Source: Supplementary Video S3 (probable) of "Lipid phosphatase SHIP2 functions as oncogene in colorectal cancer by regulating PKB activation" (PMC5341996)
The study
The authors examine SHIP2 (gene INPPL1) in patient tissue and in human colorectal cancer cell lines, using chemical inhibitors and stable shRNA knockdown, and test what it does in cell survival, signalling, migration, invasion and adhesion.

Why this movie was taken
It is one of four 2D ring-barrier migration movies, control and SHIP2 knockdown cells in two lines. The line here is unsure: the main text assigns S3 and S4 to CACO-2, the supplement to HCT116. Whether this is the non-target shRNA control or the knockdown is also unsure. Cells grew to a confluent layer around a circular barrier on a coated coverslip (fibronectin in the methods, gelatin in a figure legend); the barrier was then removed, leaving an open area. Medium contained 10% serum. Single greyscale transmitted-light panel, no fluorescent marker mentioned. One image every 12 min for 24 h (121 frames). No scale bar or printed clock.

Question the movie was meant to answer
How do the cells move relative to the open area over 24 h, how far, how fast and in what direction?

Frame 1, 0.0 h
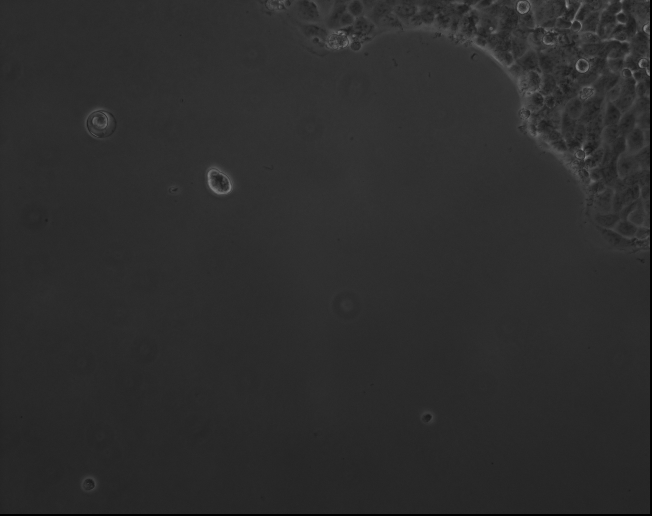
The colorectal carcinoma cells form a cohesive epithelial sheet that has just lost the barrier confining it, so cells along one side now border open, coated substrate instead of neighbours. In epithelia generally, such a free edge lets border cells extend actin-driven lamellipodia, grip the matrix through integrins and pull followers along through cadherin junctions. PI3K helps polarise this response by making PI(3,4,5)P3. SHIP2 removes its 5-phosphate to give PI(3,4)P2, which can itself recruit regulators of protrusion and adhesion, so losing SHIP2 could plausibly either speed or slow the front. The movie will show how this sheet moves, though whether it is control or knockdown is uncertain.

At the start, the sheet is closely packed, with polygonal cells meeting along continuous borders and a margin that curves around the open area, still largely carrying the barrier's imprint. Much of the margin is smooth, but a thin, low-contrast skirt at its two ends suggests that some border cells are already spreading. Rounded, refractile cells on the sheet may be dividing, dying or loosely attached; one frame cannot tell. The open area is almost cell-free, holding only a few isolated, mostly rounded cells or remnants, so later occupation should come chiefly from the sheet.

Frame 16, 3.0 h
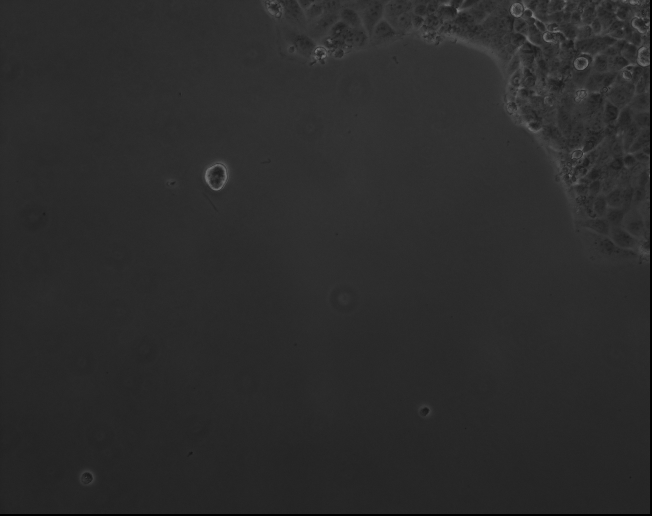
The border cells are moving into the open substrate as a connected front. After allowing for a slight drift of the whole field, most of the margin has gained roughly half to one cell width in 3 h, with no burst and no cell breaking away. Rounded cells resting on the sheet a few rows back have shifted less than the edge. This early gain therefore probably comes mainly from border cells flattening and extending lamellipodia, with followers only starting to be drawn along. The thin skirt ahead of the cell bodies fits this.

Stretches of the edge stay smooth and taut across several cells, suggesting intact junctions and perhaps a shared actomyosin cable, though actin is not labelled. The lone refractile cell has rounded slightly without spreading or migrating, so serum and substrate alone have not made it move. The large round object seen in the gap at the start was gone by 0.4 h, so it was probably floating and not attached.

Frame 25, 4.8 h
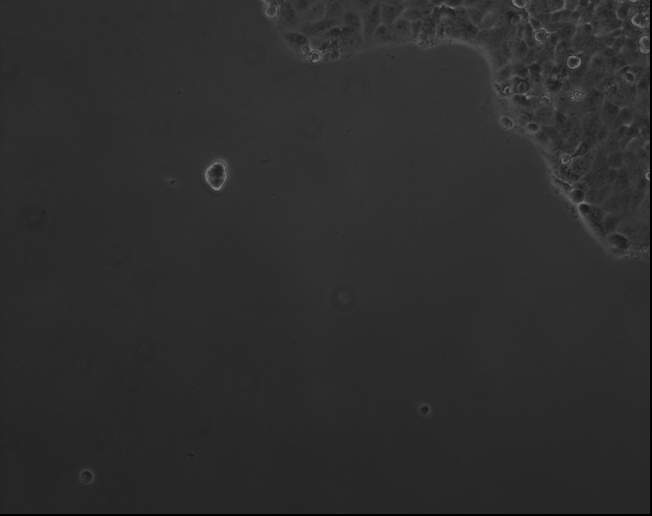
The front has stopped behaving uniformly: the border cells' hold on the substrate is strengthening in one stretch and failing in another. Along the upper part of the flank, the margin gains about half a cell width, and rounded cells riding on the sheet behind it move the same way by a smaller or similar distance. This suggests followers are now being drawn along, beyond the border-cell spreading that seemed to dominate earlier.

At the far end of the flank, the border cells lose their thin skirt between 3.2 and 3.4 h, pull back by part of a cell width and thicken. One of them blebs at 3.8 h and looks like two compact bodies joined by a narrow neck at 4.0 h, which suits cytokinesis, although a squeezed single cell would look similar. By 4.8 h compact bodies lie along a taut edge. Such a quick collapse fits actomyosin contraction overcoming weak adhesions, either in lamellipodial retraction or in rounding for division. The sheet stays continuous, so junctions seem to hold. One rounded cell bulges from the margin from about 4.2 h but remains attached. The lone cell still neither spreads nor migrates.

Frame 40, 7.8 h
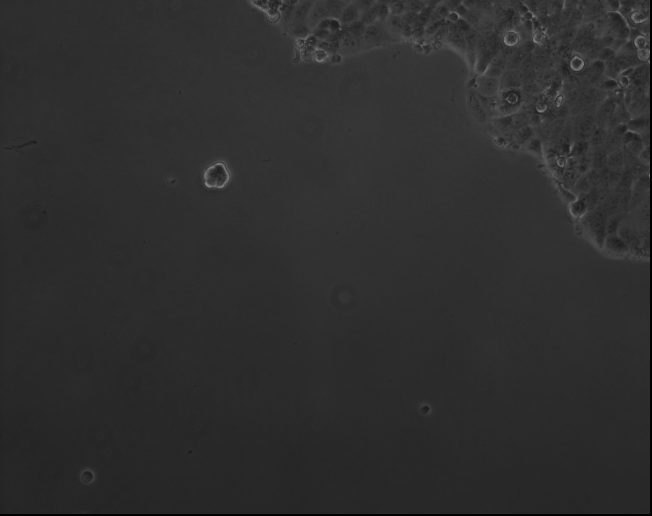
The sheet now advances by local protrusion on one stretch while cell division takes back ground on another. Border cells on the upper flank spread into a broad, thin lobe that gains about one cell width, most clearly from 6.4 h. A rounded cell riding just behind moves outward by roughly half as much, while one several rows deeper barely moves. Traction therefore seems to reach only the nearest followers, and the rest of the gain is probably lamellipodial flattening, consistent with local Rac-Arp2/3 actin assembly.

Across the concave bay, a cell just behind the margin shows a dark bar like a chromosome plate at about 6.2 h and is two compact bodies by 6.8 h, so it has almost certainly divided. A border cell beside it compacts from about 7.2 h, the margin there pulls in by up to one cell width, and by 7.8 h the cell is a blebbing, two-lobed mass. Cytokinesis is the likeliest reading, with death still possible.

At the far end of the flank, one of the compacted border cells flattens again by about 5.8 h, and a thin rim lies along the edge, although the front gains little. The earlier retraction thus looks at least partly reversible, as respreading after contraction or division would be, which argues against death as its main cause. A rounded cell still bulges there, attached.

The isolated "lone cell" becomes distinctly lobed from about 6.4 h. It may be a small clump, though large blebs or division are possible. It still does not migrate.

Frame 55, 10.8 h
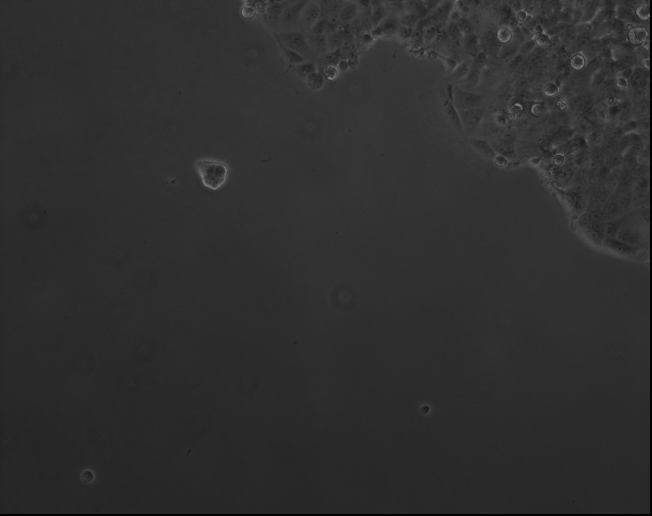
Two border regions now pull ahead as separate prominences, and here the cells translocate as well as flatten. On the upper flank, spindle-shaped border cells lying along the edge carry their bodies outward by about one cell width behind a thin rim. A rounded cell at that margin keeps pace, while riders a few rows back shift a third as far or less, so motion still fades steeply with depth. In the neighbouring prominence, across the bay, the blebbing border cell resolves into two bodies at 8.0 h that flatten into the margin by about 9.0 h, which supports division over death. That margin then gains about one cell width, mostly after 9.2 h, so respreading daughters are part of the renewed front. The bay between the prominences deepens because its base does not advance and may pull back slightly, probably under tension along intact junctions.

At the far end, the bulging cell flattens into the edge by about 10.4 h, strengthening the case for recovery, yet the front barely gains: respreading alone does not produce advance. A rider on the upper flank blebs and shrinks, perhaps dying.

The isolated clump extends a one-sided skirt from about 9.2 h, so it is alive and spreading, though hardly migrating.

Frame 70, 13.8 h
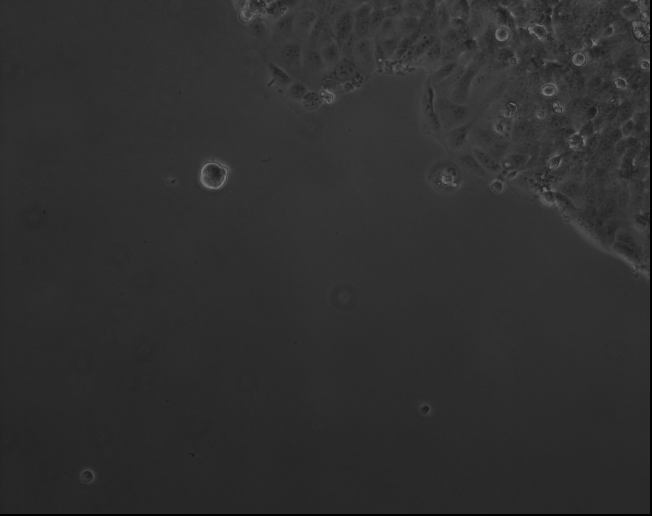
The sheet now advances on several stretches at once, and the bay between the two prominences starts to fill: its base moves out by about one cell width, roughly matching the neighbouring prominence tip. The pull-back noted earlier was therefore transient, and intact junctions may now be transmitting traction to these cells. On the upper flank, the spindle cells again carry their bodies outward behind a thin rim, while riders a few rows back barely move.

Toward the far end, the concave edge fills and straightens by about 12.4 h, so recovery there now yields modest advance, perhaps aided by edge tension. A rounded border cell protrudes about one cell width but stays tethered. Deeper in the sheet, a cell contracts with strands radiating to its neighbours, possibly before extrusion.

The isolated clump largely withdraws its skirt by about 11.6 h, puts out another fringe at 12.0 h, and rounds into a smooth, compact body only by about 13.4 h, so its spreading is repeated but not sustained. The refractile cluster beside the upper flank, displaced abruptly by 13.8 h, is probably loose dead cells, not a migrating escapee.

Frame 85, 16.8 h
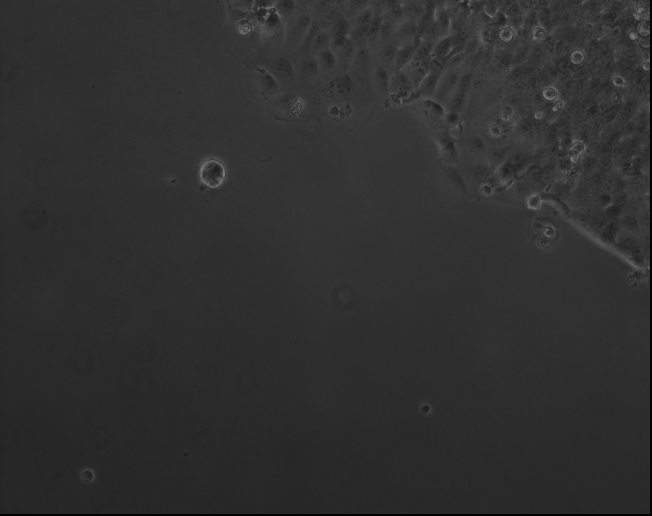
Cell division now reshapes the front: the bay fills while border cells in the upper-flank prominence give up ground as they divide. The bay's border cells advance by one to two cell widths, keeping their links to both sides. The neighbouring prominence spreads a broad thin lamella nearly one cell width farther, probably through continued actin assembly and new adhesions.

On the upper flank, the border cells hold a thin convex edge until about 16.2 h. By 16.2–16.4 h a cell just behind that edge has gathered its chromosomes into a dark bar, a metaphase plate, and by 16.6–16.8 h it has separated into two compact bodies. A neighbour nearer the tip also darkens and compacts, and the edge beside them pulls back and becomes scalloped. Mitotic rounding, known from other epithelia to need Rho-kinase-driven actomyosin contraction (PMC7132200), is therefore the likeliest cause, with ordinary lamellipodial retraction perhaps adding to it. The lower side of this prominence keeps its thin skirt and gains about one cell width. Riders farther back barely move.

Toward the far end, the edge stays taut with little gain; its rounded border cell shifts along the margin but remains tethered. The contracted cell deeper in loses most of its strands and rounds up, consistent with extrusion, though unproven. The refractile cluster travels several cell widths within an hour, confirming that it is loose. The isolated clump stays compact.

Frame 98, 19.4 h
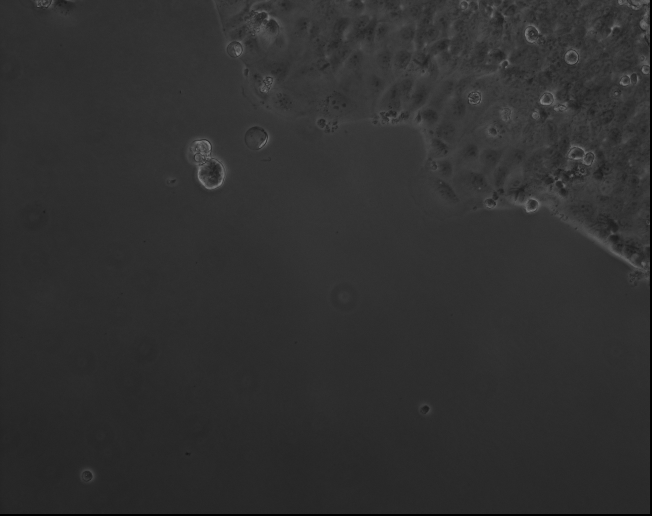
The upper-flank retraction reverses as its dividing border cells finish mitosis and their daughters respread. A second border cell there resolves into two at 17.2 h. A third, at the corner with the bay, shows a plate-like bar at 17.8–18.0 h, rounds into a blebbing ball, and separates by about 18.4–18.6 h. The daughters flatten by about 19.0 h, and the edge regains most of one cell width, probably as new adhesions let Rac-driven protrusion resume. This run of divisions explains the lost ground better than death or a spontaneous protrusion-contraction cycle. The border cell at the tip, which does not divide, meanwhile pushes a very thin lamella about one cell width farther out. The scallops give way to a smooth concave arc joined to the bay's straight edge. The bay also gains part of a cell width, suggesting linked junctions share tension, while deeper riders barely move.

Toward the far end, a thick curved border cell largely flattens into the margin, but the edge remains taut and hardly advances, and its rounded cell stays attached.

Deeper in, the contracted cell's site now shows two refractile bodies beside a trail of small fragments; fragmentation, extrusion or division remain possible. A large refractile body rests on the neighbouring prominence from 17.6 h and comes loose by 19.2 h, and at 19.4 h two such bodies lie near the isolated clump. They are probably drifting dead cells, not its daughters or escapees. The clump stays compact.

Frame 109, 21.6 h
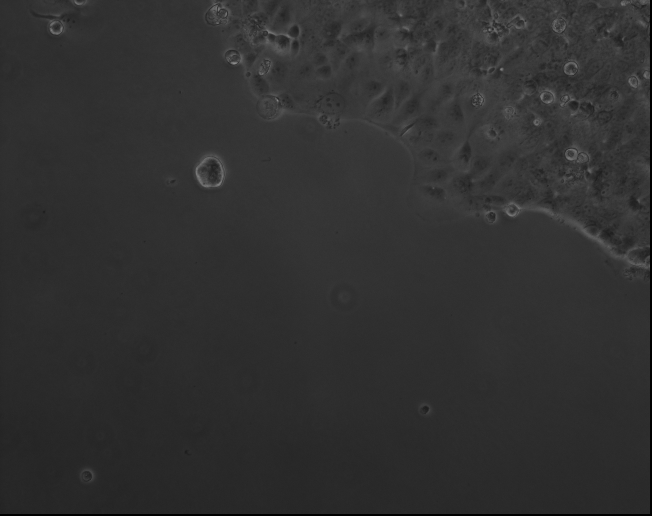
The sheet is now rounding off its most concave corner, where the bay meets the upper-flank prominence, while cells behind the front go on dividing. Border cells at the corner spread a thin lamella, clearly from about 19.8 h, turning the sharp corner into a smooth arc and gaining close to one cell width, while the adjacent straight edge of the bay hardly moves. Local protrusion probably drives this, helped by tension along linked junctions. A narrow, slit-like crease behind the arc from 20.4 h and a newly spindle-shaped cell deeper in the prominence fit stretching, though neither proves it.

In the neighbouring prominence, a cell that carries a chromosome plate at 19.4 h becomes two small bodies at 20.0 h, and these flatten over the next hour. Another shows a plate at 20.6–20.8 h and is two daughters by 21.6 h. At least some of the dark, compact bodies here are thus dividing cells, and proliferation adds cells to the advancing region. The dark bodies beside them show no plate and may simply be contracting.

At the far end, the taut edge becomes undulating and its last cells bulge, with almost no net advance; the rounded border cell slides along the margin, still attached.

The large bodies leave within 0.6–0.8 h, confirming that they floated, and the clump stays compact. Across the gap, a thin cell with a long process moves farther into view, possibly a solitary migrant of unknown origin.

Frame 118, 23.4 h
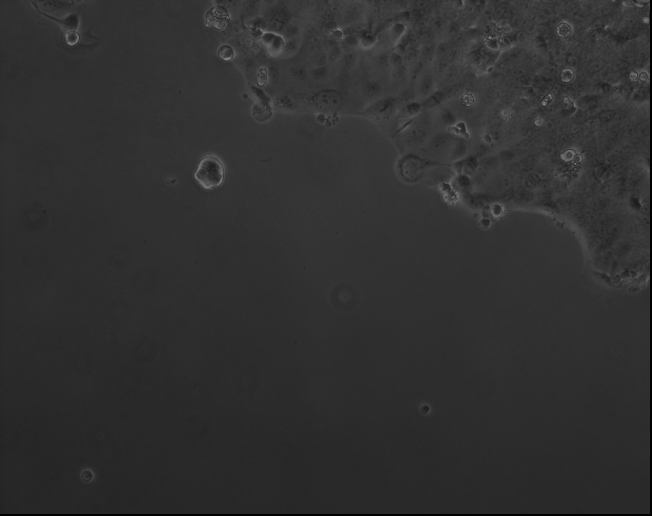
The upper-flank prominence loses its tip, amid dividing cells, just as the far end finally advances. Behind the tip, one cell shows a plate-like bar at 22.2–22.6 h and then rounds up, and another appears as two compact bodies at 22.8 h, so mitosis explains at least part of the darkening and drawing together seen here. The spindle-shaped cell nearby thickens by 22.2 h. The tip's thin lamella then collapses within a single interval, between 22.4 and 22.6 h, leaving spikes that probably mark lingering adhesions. Its cell becomes a knobbly, blebbed mass still on the margin. Earlier border cells on this sheet blebbed in the same way before becoming two, so division is more likely here than death, although no plate is seen in this cell. Beside it, a border cell rounds into a broad disc by 23.2 h and bulges outward, trailing a strand to the sheet. Near the concave corner, another cell carries a plate at 23.0–23.4 h while its neighbours compact.

At the far end, the ruffled border gains more than one cell width, deepening the concave edge beside it, so this stretch was delayed rather than unable to move.

Across the gap, the thin cell's body enters with its long process behind and a rounded cell alongside, supporting migration. The clump stays compact.

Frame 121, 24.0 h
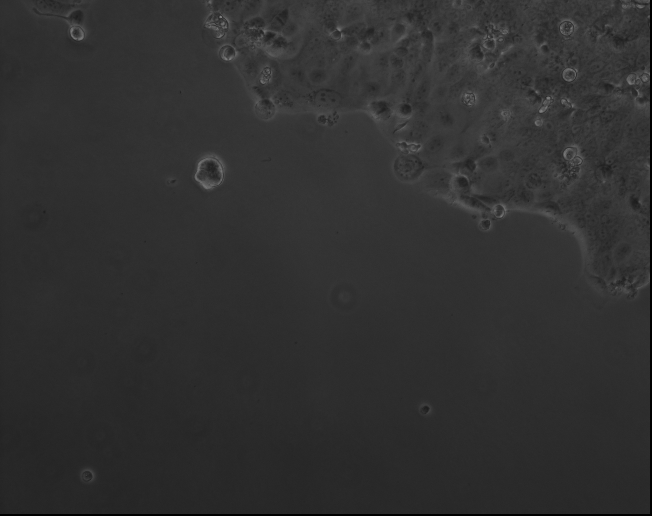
The cell at the prominence tip recovers, apparently as two daughters. Its knobbly mass loses its blebs and resolves into two small compact bodies by 23.6 h, which flatten into thin, elongated shapes along the margin by 24.0 h. This fits cytokinesis followed by respreading, the sequence seen in earlier blebbing border cells, although reversible contraction of one cell remains possible because no chromosome plate was seen in it. A thin lamella refills the edge toward the disc-shaped cell, which stays rounded and attached.

Near the concave corner, the cell with the chromosome plate has become two by 23.6 h, and adjacent cells round up, at least one with a dark bar, so more divisions are probably under way. The far end gains only slightly. A refractile fragment crosses several cell widths over the sheet, so it is loose. Across the gap, the thin cell loses its skirt and withdraws slightly, weakening the case for persistent migration.

After 24 h the sheet remains cohesive, having advanced at most about five cell widths by uneven protrusion that dividing border cells repeatedly interrupted, and most of the gap stays open. Without knowing whether SHIP2 is depleted, this slow advance cannot be attributed to it.

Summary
The carcinoma cells invade the open substrate as a cohesive sheet: border cells spread thin lamellae, and intact junctions probably pass traction to nearby followers. Early gain (0–3 h) is modest and mostly spreading. The front then becomes uneven. Far-end cells retract at about 3.2–3.6 h, perhaps with one dividing, and later respread. By 7.8–10.8 h the upper-flank prominence and then its neighbour across the bay lead, with border cell bodies now moving outward too. The bay between them fills from about 12.4 h, and by 21.6 h its corner with the upper-flank prominence has become a smooth arc. Division repeatedly interrupts protrusion. The neighbouring prominence pulls in as cells divide at 6.8 h and probably 7.8–8.0 h. The upper flank retracts at 16.6–18.6 h while three of its cells become two in turn, then respreads by about 19.0 h. The same prominence loses its tip lamella at 22.4–22.6 h, amid dividing cells, and its margin partly refills by 24.0 h. Chromosome plates and paired daughters are visible; the actin, adhesion and tension changes behind the edge movements are not labelled. The far end finally advances from about 21.6 h. No cell is seen migrating out of the sheet, and most of the gap stays open.

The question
The sheet moves outward into the open area, roughly perpendicular to its local edge. Comparing 0.0 h with 24.0 h and allowing for drift, the bay and prominences gain about three to five cell widths, or one every 5–8 h. The far end gains about two, mostly in the last 2.5 h, and the concave edge beside it about one to one and a half, roughly half of that in the first 3 h. Progress is neither steady nor uniform, and cells deep in the sheet barely move.

The movie answers the question partly. Direction and relative distance are clear, but without a scale bar true speed is not, and one field samples little of the ring. Two of the paper's other movies show spiky, loosely joined cells, whereas this one and the fourth show cohesive sheets, which suits CACO-2 better than HCT116. The fourth movie's front gains about one to four cell widths by eye, so this pair shows no obvious difference in distance. With one field each and genotype unknown, neither movie can show SHIP2's effect.

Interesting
The clearest local retractions coincide with border cells dividing, and ground is regained as daughters respread. Division may cost the front its grip for an hour or two. I am confident of the divisions with plates and paired daughters (at least six), moderately confident that they cause the retractions. Imaging H2B with paxillin and F-actin, and repeating the assay with division blocked, would test it; a PI(3,4)P2 probe would show whether this lipid changes at the same edges.

The far end stays almost fixed from about 4 h to 21 h behind a taut edge, then gains about two cell widths in under 3 h. Release of edge tension or a new adhesion could be the trigger. Confidence is low, because the stretch lies at the limit of the field. Labelled myosin light chain with local laser cutting of the edge would test it.

The isolated clump puts out a skirt at about 9.2 h, is compact by about 13.4 h and hardly migrates, while border cells advance. Net migration may need a sheet's cohesion or polarity, or this clump may simply be poorly attached. Confidence is low, with one example. Plating single cells, clumps and sheets on the same fibronectin, with and without E-cadherin blocking, would separate these.

